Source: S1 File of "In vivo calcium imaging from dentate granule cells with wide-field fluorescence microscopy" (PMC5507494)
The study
The authors build a low-cost wide-field fluorescence microscope (40x, 0.8 NA water-immersion objective, CMOS camera) and test its use for recording from small, densely packed neurons, the dentate granule cells (soma about 10 µm), in awake head-restrained mice.

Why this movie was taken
It is an example recording from one adult male C57BL/6J mouse (dg4-2) running on a treadmill along a virtual linear track for sugar water. AAV1-syn-GCaMP6f was injected into the granular layer; overlying cortex and CA1 were removed and a glass-covered cannula placed above the dorsal dentate gyrus. GCaMP6f is a calcium sensor, brighter when calcium rises. Single greyscale panel showing dF/F: each frame is compared with the mean of the entire movie, so grey level is change relative to that mean, not raw fluorescence. There is no optical sectioning, so out-of-focus light contributes. Acquired at 10 frames/s, displayed at 30 frames/s; the file seems to contain repeated frames, so the exact time per file frame is unsure. No clock or scale bar.

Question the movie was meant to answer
How does the calcium signal in the dentate gyrus vary over space and time while the mouse runs, and at what spatial scale can it be seen?

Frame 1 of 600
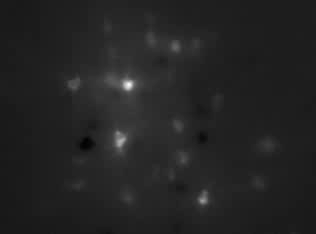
The dentate gyrus is the hippocampus's input gate. Its granule cells, small somata packed tightly in a layer, receive entorhinal input about place and context and excite CA3 through mossy fibres. Other work shows that they fire sparsely, because they rest far below threshold and local interneurons inhibit them strongly; this is thought to help keep similar experiences distinct. Spikes open voltage-gated calcium channels, and GCaMP6f reports the resulting calcium rise, which outlasts the spikes by hundreds of milliseconds. The synapsin promoter is not granule-cell specific, so some signals could come from interneurons or mossy cells. The experiment asks whether individual cells can be followed as the mouse runs.

At the start, activity is already sparse and uneven. One compact, soma-like source is far above its movie mean, probably a cell that has just fired a burst. An irregular cluster nearby may be two or three adjacent active cells, or one soma with its proximal dendrite. A dozen or more others are weakly raised, the blurrier ones probably lying deeper. A few dark, soma-sized spots are probably cells now below their own mean, so they should brighten at other times, although tissue movement could also darken them. The surrounding tissue stays near its mean, with no sign of a layer-wide calcium rise.

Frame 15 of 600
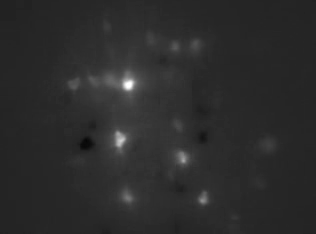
Individual cells are changing their calcium independently. Two initially weak somata, one in the lower centre and one near the lower edge, brighten steadily, as does one in the upper row, and a faint source emerges between two already raised cells. Over the same interval several weak cells sink toward their means, and the bright soma at lower right, after holding at first, starts to fade. Opposite changes in stationary cells argue against a shared cause such as focus drift, and fit spikes adding calcium in some cells while pumps and buffers clear it in others.

The irregular cluster brightens by nearly a fifth. The brightest cell also rises, but its core reaches the top of the display range, so its true peak cannot be read. The first note suggested a burst just past, but ongoing firing is likelier, since GCaMP6f usually decays within a few hundred milliseconds; slow calcium clearance is also possible, and the exact interval is uncertain. The darkest cells remain below their means, probably still quiet. The slight lift of the background extends to the field edges, so it need not be neuropil calcium.

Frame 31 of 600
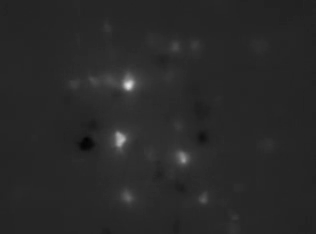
Most active cells are now clearing calcium, and few new ones replace them. The soma near the lower edge, which was brightening earlier, fades steadily after a short plateau, completing the rise and fall expected when a brief burst ends and pumps and buffers outpace entry; the bright soma to its right loses about half its signal. The leftmost cell, the right-hand cell of the upper row, the weak central source and the blurred source at the far right also sink toward their means. The brightest cell leaves the top of the display range late in the interval and dims by at least a fifth, so its firing has probably slackened without full recovery.

Some of this fall could be shared, since the background dims too, but the irregular cluster stays high, and a blurred source at upper right, probably a deep cell, and a faint one between the cluster and its lower-right neighbour brighten before levelling off. Cells therefore still differ, with the cluster probably still firing. The darkest cells stay low and a few faint areas deepen, perhaps cells becoming quiet. Ensemble activity is waning cell by cell; whether running changed is not visible.

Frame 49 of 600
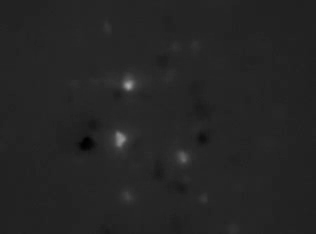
The decline now reaches almost every active cell, with calcium clearance outpacing entry. The brightest cell dims smoothly, without a fresh jump, and the irregular cluster, which had held out, fades too, so its firing has probably slowed or stopped. The cluster's lower-right neighbour and both cells near the lower edge lose signal, while the weak sources left of the brightest cell and the blurred ones at far right nearly return to their means. No clear new transient appears, although the faint uppermost source barely changes.

So widespread a fall suggests weaker entorhinal drive or stronger inhibition, or simply indicator decay after bursts that ended close together. The background also falls slightly, so a shared optical contribution is possible, but the cells stay in place and in focus, and their unequal decline argues against movement as the main cause. Faint soma-sized patches deepen below their means, perhaps cells falling quiet, while the darkest stay low.

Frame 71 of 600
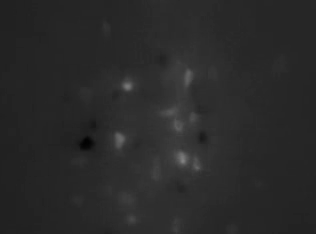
A new group of cells is being recruited while the earlier ensemble keeps clearing calcium. The decline continues at first; then an elongated source at upper right and a small one near the lower edge rise, followed by a streak-like source and, last, a ring-shaped soma and several neighbours. The ring fits a focused cell whose GCaMP is largely excluded from its nucleus; the elongated sources may be obliquely viewed somata or dendrites. The cluster's lower-right neighbour reverses its fall and brightens, so it has probably resumed firing. A patch to its left swings from below to above its mean, supporting the earlier idea that some dark spots are temporarily quiet cells.

Shared entorhinal drive or a local release from inhibition could explain this near-synchrony. The haze around the group may be neuropil calcium or deeper cells out of focus. Slight movement could contribute, but the brightest cell and cluster barely shift and continue dimming, favouring local activation. The darkest cell stays low.

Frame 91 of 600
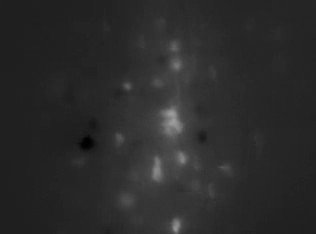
The new ensemble is growing by staggered recruitment, while its earliest members already clear calcium. The streak-like source and the ring-shaped soma keep brightening, and the ring fills in as it does so. A soma above them and one at the lower edge rise early and then hold, probably through continued firing. An elongated source below the ring climbs later. A second, larger ring with a dim centre comes up gradually at the lower left of the first, and another source brightens between the streak and the first ring, so that light from at least four neighbours merges into one lobed patch. Small sources farther up and to the lower right join last. Meanwhile the elongated source at upper right and the small one near the lower edge fade.

This weakens the earlier idea of near-synchrony: successive inputs, perhaps as the mouse advances along the track, fit better than one shared pulse, though position is not shown. A thin line linking the upper soma to the streak may be a dendrite. Haze confined to this zone suggests neuropil or deeper cells. The original brightest cell keeps dimming in place, arguing against a focus shift, and the darkest stays low.

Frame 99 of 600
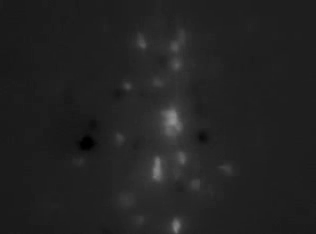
The central ensemble is turning over rather than simply declining: some members have passed their peak while others still gain. Within the merged patch, the streak-like source and the second ring at lower left peak early and then clear calcium, while the source between the streak and the first ring keeps rising for about half the interval and then dims no faster than its surroundings. The soma above the patch and the compact source below it fade throughout; spiking there has probably slowed enough for pumps and buffers to outpace entry. The thin line above the patch fades with the soma, which fits a dendrite but does not prove one.

New cells join in turn. A small soma at lower right and a weak source near the lower edge rise first, then level off or slip back; an elongated source at upper left climbs throughout, and a blurred one beside the uppermost soma appears last. This again favours staggered inputs over one shared pulse. The elongated source below the patch gains early and then stays high against falling surroundings, probably through continued firing, and the lower-edge soma loses little.

The background drops in the second half out to the field edges, so part of the late dimming, and of the darkening of the below-mean spots, may be optical or diffuse neuropil signal. Opposite changes in stationary cells still indicate individual activity.

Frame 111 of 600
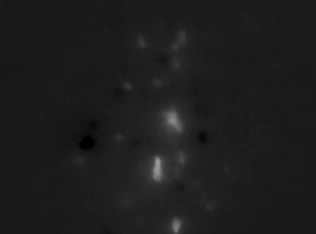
Neighbouring cells in the central ensemble are separating by how long they stay active. The second ring, at the bottom of the merged patch, clears its calcium progressively until it nearly disappears, and the streak fades too, while the cell in the middle of the patch keeps most of its signal, as does the diagonal source beside the ring. That diagonal source lies where the first ring-shaped soma appeared, so it is probably that soma, now filled in and obliquely viewed, rather than a bare process. The patch was therefore several sources with independent time courses, so differences in timing can distinguish adjacent cells even where out-of-focus light blends them.

The elongated source below the patch brightens by about half early on and then holds, supporting continued or renewed firing, and the lower-edge soma stays high. Most recent recruits at lower right and upper left fade, as expected after brief bursts. The blurred source beside the uppermost soma strengthens as that soma dims, and another faint source rises at lower right, then slips back. The background falls slightly, but these opposite changes without obvious movement still favour cell-specific activity. The darkest cell stays low.

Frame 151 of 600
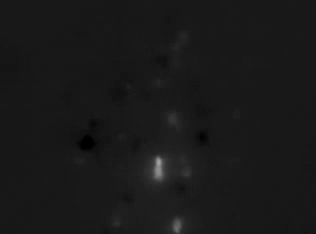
The central ensemble is shutting down unevenly, leaving two cells or small groups that probably still fire. Calcium in the formerly merged patch falls smoothly: its middle cell and the diagonal source dim together. Because the diagonal source was a soma active on its own before the middle cell joined it, these are probably two neighbours falling silent together rather than one cell with its dendrite. The elongated source below dips, recovers and ends slightly brighter. Clearance should have lowered it, so repeated spiking is likely; its lower lobe dips about a fifth while the upper one barely falls, which favours two adjoining somata over a soma with a dendrite. The lower-edge soma fades, then brightens again late, probably a renewed burst.

Beside the elongated source, one small cell declines while its neighbour below rises early and stays weakly active. Several faint sources flash late and subside, and one near the lower edge appears last. A blurred patch at lower left swings below its mean, again fitting a cell falling quiet. The background brightens slightly and dims again, so some of the late flashes and falls may be partly shared.

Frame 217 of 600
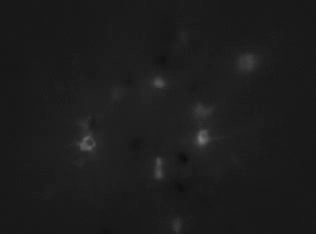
The two darkest somata finally switch on, bearing out the first note's prediction that they were quiet cells below their own means. Both lift briefly before frame 190, the right one almost to its mean and the left one only slightly, and darken again, perhaps after a few spikes. From about frame 203 both form faint rims almost together; the right one then climbs more steeply and its centre brightens sooner, while the left becomes a bright ring. In the ring, calcium signal rises in the cytoplasm around a centre that stays dim, as expected if GCaMP is largely kept out of the nucleus. Fine lines beside both cells may be dendrites. Such close timing on opposite sides of the field suggests a common input, though coincidence is possible.

Meanwhile, both lobes of the elongated source fade together, so its sustained firing has probably ended, and the merged patch disappears. The soma above it fires early, recovers and fires again; the lower-edge cell fades and rebounds at the same late moment. A source just above the right-hand soma also fires early and stays active, as does a blurred, probably deep cell at upper right. The background lifts slightly at the end, perhaps inflating these late rises, but not enough to explain the dark-to-bright reversals.

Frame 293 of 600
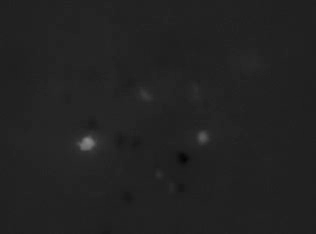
The two late-activated somata now show calcium signal spreading from cytoplasm into the nucleus. The left one first dips, then brightens sharply as a ring with thin processes, probably from new bursts; its centre starts at half the rim's signal, matches it near frame 256 and then outlasts it, so that by the end the solid disc is brightest in the middle. The right one fills earlier, peaks near frame 237 and also declines slowly as a disc. This revises the earlier nuclear-exclusion reading: the nucleus probably contains some GCaMP, whose signal lags on the way up and on the way down. Out-of-focus light alone would not make the centre outlast the rim. The cause of the lag is open: in cultured hippocampal neurons calcium crosses the nuclear envelope without measurable delay (PMC1950097), so slow nuclear buffering or removal may matter more than the pores. Slow decay therefore need not mean continued firing, which may also apply to the first brightest cell.

As the left soma surges, several upper cells and one below the elongated source rise within a short span, suggesting a brief shared drive. One blurred member clears quickly, the rest gradually, while the source above the right soma dims, then briefly rebounds. The elongated source and lower-edge cell fade. The late background lift cannot explain these declines; activity is sparse again.

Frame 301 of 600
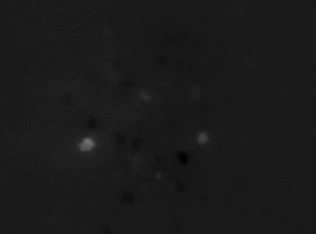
The network is in a quiet phase, with the last active cells clearing calcium and no clear new transient. The two late-activated somata fade smoothly in place as filled discs, by more than the surrounding tissue does, so their spiking has probably slowed or stopped while pumps, buffers and slow nuclear recovery bring the signal down. The upper process-like source and the small cell below the centre weaken too, and the blurred, probably deep source at upper right and the weak one near the lower edge almost vanish.

The background dims out to the field edges, so part of these weak losses, and the clearer dark spots, may be optical or diffuse neuropil signal rather than newly silenced cells. The darkest soma-sized spot stays low throughout; it lies exactly where the first cluster's lower-right neighbour was active early in the recording, so it is that cell, now silent. A faint haze below the paired dark spots emerges against this decline, perhaps a deep cell or neuropil, but it is too weak to assign.

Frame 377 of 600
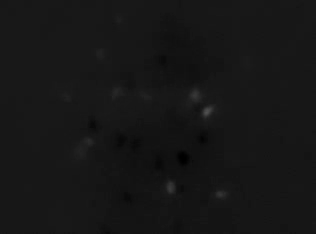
The network leaves its quiet phase by recruiting a new, scattered ensemble, while the two late-activated somata finish recovering. The right one clears its calcium and falls below its own mean. The left one shrinks to a small remnant, briefly with a dim rim around a brighter centre. The remnant lies where the centre of its earlier ring was dim, so nuclear calcium lagging behind cytoplasmic clearance is a good fit, though the signal is weak. A blurred source beside it, probably a deeper cell, outlasts most of its decline.

Recruitment is staggered, then converges. The upper process-like source brightens again first, followed by a probably deep cell at upper right; the soma above the right-hand cell and one near the lower edge come next. Several upper-left cells, one with a thin upright process, and a lower-right cell then rise together, suggesting a brief shared drive. Most soon fade, but the neighbour below the upper-right soma peaks later, so cell-specific firing or input still shapes timing. A falling background may exaggerate the final dimming. The darkest cell stays silent through this wave, so recruitment remains selective.

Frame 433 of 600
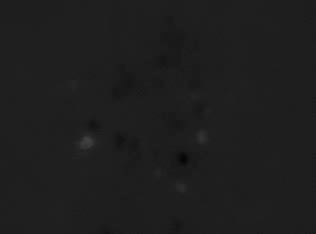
The two somata that switched on late before now probably fire again, the left first and the right later, so their earlier recovery was a pause. The left jumps from a faint remnant to a bright, irregular soma, joined by a source just above it that later brightens separately, and then fades gradually as a filled disc. The right lifts to its mean early and climbs well above it only as the left declines. Return visits to a preferred track location could cause this, but position is not shown.

Other cells also take turns. A ring-shaped soma at upper left rises first, then fades as a neighbour below it brightens briefly. Near the lower edge, a ring appears beside the previously active cell and outlasts it; its centre fills as the rim dims, again consistent with nuclear signal lagging behind cytoplasmic calcium. A dark spot to its left briefly brightens, another temporarily quiet cell. Late on, the lower lobe of the elongated source brightens while the upper lobe barely reaches its mean, which supports two adjoining cells.

The upper-right pair clears its calcium; the lower-right cell also fades, but only after a second brief transient. The darkest cell stays below its mean throughout; its slight final softening coincides with a background lift, so it need not be activation.

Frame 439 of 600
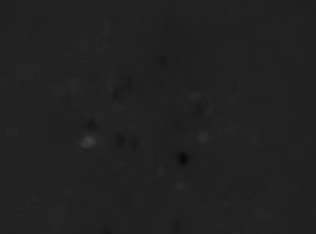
Little happens at the level of individual cells: those already active clear calcium, and no distinct new transient appears. The left late-activated soma dims unevenly, its lower edge losing about half its signal while its centre barely changes, as expected if cytoplasmic calcium clears ahead of nuclear calcium. The right one and the cells near the lower edge lose more of their weak signal. Spiking in them has probably slowed or stopped, leaving pumps and buffers to bring calcium down.

Meanwhile the broad below-mean areas higher up and around the centre shrink toward the background, while faint, ill-defined patches appear in scattered places late on. A diffuse rise in neuropil calcium could do this, but the lift reaches the field edges, so an optical change is at least as likely. The left soma's brightest point shifts slightly toward its centre, but the darkest cell stays put, so this reflects uneven clearance rather than clear brain movement. The faint patches are therefore not good evidence of recruitment. The darkest cell stays well below its mean despite the lift, which supports the view that its earlier softening was not activation.

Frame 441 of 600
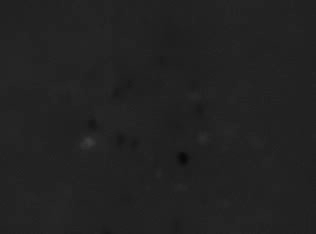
The network stays quiet: no cell shows a clear new calcium transient over these two file frames, probably 0.2 s or less of real time. The left late-activated soma dims slightly and keeps its place, with its centre still filled. That fits pumps slowly lowering calcium after its burst, with nuclear exchange possibly prolonging the signal, though so small a drop is close to frame-to-frame flicker. The right late-activated soma and the weak cells near the lower edge barely change, so their calcium is either clearing too slowly to measure here or held up by occasional spikes.

The faint patches up and to the left of the left soma fade again almost at once, which supports the earlier view that such patches are not recruited cells. The darkest cell and the paired dark spots remain below their own means, probably still silent.

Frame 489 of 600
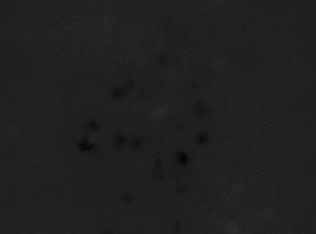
The two late-activated somata end their second active period, and a few different cells take over weakly. The right soma loses its signal early and sinks below its mean. The left one stays bright at first, then collapses from the edge inward: a dark crescent appears along its lower side while a small bright remnant persists, until most of the soma is below its mean. The remnant lies where the centre of this soma's earlier ring was dim, and the crescent where its rim was bright, so cytoplasmic calcium clearing ahead of nuclear calcium fits better than a neighbouring cell or process, which cannot be excluded. Several weak cells below centre also fall below their means, as expected when previously active cells go quiet.

Meanwhile a blurred, diagonal source above centre emerges and strengthens, probably an obliquely viewed or deep cell starting to fire; a small upper-right source joins late. One cell near the lower right edge brightens only briefly, and a far-right one brightens, then fades. The background dips, lifts and dips again without sustaining these changes. The darkest cell stays silent, so recruitment remains sparse and selective.

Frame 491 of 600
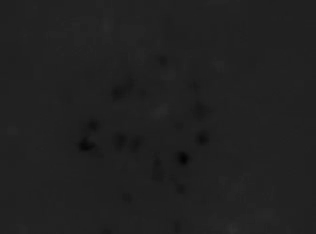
The network stays quiet: no cell starts a clear new transient over these two file frames, probably 0.2 s or less of real time. The left late-activated soma keeps its dark lower crescent, so most of it remains below its own mean with no renewed burst. The small remnant beside it is now harder to distinguish, which could be the last calcium clearing, but so small a change is close to flicker and cannot settle whether it was nuclear signal or a neighbouring cell or process.

The diagonal source above centre remains weakly above its mean without strengthening further, as expected if its firing has paused or only just balances clearance. The weak below-mean cells lighten slightly and darken again together, which fits a shared optical fluctuation better than spikes in each. The darkest cell and the paired dark spots keep their places below their means, probably still silent.

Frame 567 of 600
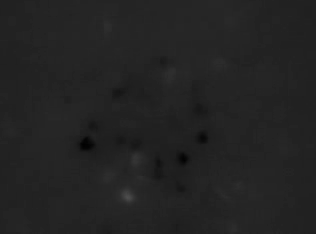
Two cells below centre switch on in sequence, ending the quiet phase. A blurred source beneath the paired dark spots rises first, dips and partly recovers before fading, probably because a deeper cell fired more than one burst; it may also be what produced the unassigned haze there earlier. A cell farther down starts weakly from below its mean, then climbs quickly to the brightest signal in the field, holds, and begins clearing calcium. It lies exactly where the lower-edge soma brightened at the start and a dark spot flashed later, so this is the same cell firing again after a long silence. The staggered onsets fit separate inputs or thresholds better than one shared pulse, and a fainter source appears between and to the left of them last.

The left late-activated soma loses its remnant, and its dark crescent fills out into a solid below-mean body. This favours residual calcium within that soma, though a neighbour falling quiet remains possible. The diagonal source above centre fades early. The darkest cell softens slightly as the background lifts, so it is probably still silent.

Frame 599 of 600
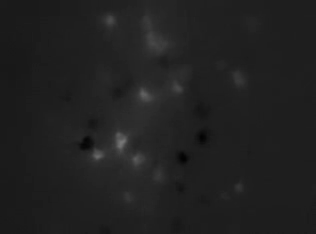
The network ends the recording by recruiting a new, scattered ensemble, each cell at its own time. The source beneath the paired dark spots fires again first, with a small lower-right cell. An upper-right cell and one beside the left late-activated soma follow, then the uppermost soma. Finally the left member of the dark pair reverses into the brightest signal, while two cells above centre and a blurred upper group, probably deep cells with an upright process, come on. The reversed spot has the place and shape of the irregular cluster seen at the start, so the cluster had fallen silent and now fires again. The lower lobe of the elongated source also rises weakly above its mean, clearly ahead of the upper lobe, as two adjoining cells would.

Staggered onsets again favour successive inputs, perhaps along the track, though the late bunching could reflect shared drive. The earlier bright lower cell holds, with at most a slight rebound, before clearing its calcium. Haze grows around the active zone while the field edges darken, so neuropil or out-of-focus somata, not a uniform optical lift, probably contribute. The three darkest somata stay low beside active neighbours, so signals remain distinguishable near single-cell scale.

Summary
Dentate granule cells rest far below threshold under strong inhibition, and two-photon work in running mice finds only a small fraction with more than one transient a minute (PMC9585038). Spikes let calcium in, GCaMP6f reports it, and pumps and buffers clear it. Times are file frames. The picture changes in steps of about 2.9 file frames, as if each 10 Hz camera frame were repeated, so the movie probably lasts about 21 s.

At frame 1 a compact soma and an irregular cluster led a scattered ensemble, which was fading by 49. From 71 to 91 central cells joined in sequence, merging into a lobed patch of at least four sources that separated by 111 as its members declined at different times. The two darkest somata switched on together near 203, peaked near 237 and 263 and then faded slowly. After a quiet phase near 301, another scattered ensemble peaked around 350–360, and the late pair probably fired again by 433. Activity was sparse from 439 to 491, then two lower cells fired in turn by 567. By 599 a new ensemble included the original cluster, while the late pair was again below its mean. Staggered onsets suggest successive inputs, though drive was not measured.

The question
The movie answers this partly. In space, signals come from scattered soma-sized sources, several of which rise, fall or reverse in place beside neighbours doing otherwise (frames 71–111, 217, 293, 599). Changes are therefore visible near single-cell scale. Some sources merge, as in the patch at 91, and haze around active zones could be neuropil or deeper cells, so not every source is one cell. In time, small ensembles turn over, separated by quiet phases (301, 439–491), with no clear layer-wide calcium wave. Single sources fall to half in 10–40 file frames, roughly 0.3–1.4 s on the step-based timing. Silent cells stay invisible in dF/F, so the active fraction cannot be read. Position and speed are not shown, so the link to running is untested, and cell types stay unknown.

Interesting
First, ensembles may partly recur. The cluster, uppermost and lower sources present at frame 1 are active again at 599, and without the first brightest cell, which does not return, source strengths at the two ends correlate weakly (rank correlation about 0.4, against about zero or below from 217 to 489). This could mean a revisited location; confidence is low to moderate. Test by aligning traces to track position over many laps, against shuffled data.

Second, a late soma changed from ring to filled disc: its centre had half the rim's signal at 217, equalled it near 256 and outlasted it, leaving a remnant in the same place after both active periods. Nuclear signal probably lags and outlasts cytoplasmic calcium, perhaps influencing transcription. Confidence is moderate, since focus could contribute and cultured hippocampal neurons show no measurable delay at the nuclear envelope (PMC1950097). Test with two-photon imaging of nuclear and cytoplasmic sensors.

Third, the darkest cell from 293 onward was active at 1 and 91, so it is not inherently silent. The late pair shows the reverse order. The left late soma is about 1.4 times wider than most other sources, and stays active long. This could reflect place tuning, blur, or a mossy cell or interneuron, since large dentate cells can be either (PMC3572871); confidence in cell type is low. Test with granule-cell-specific GCaMP or post-hoc staining.

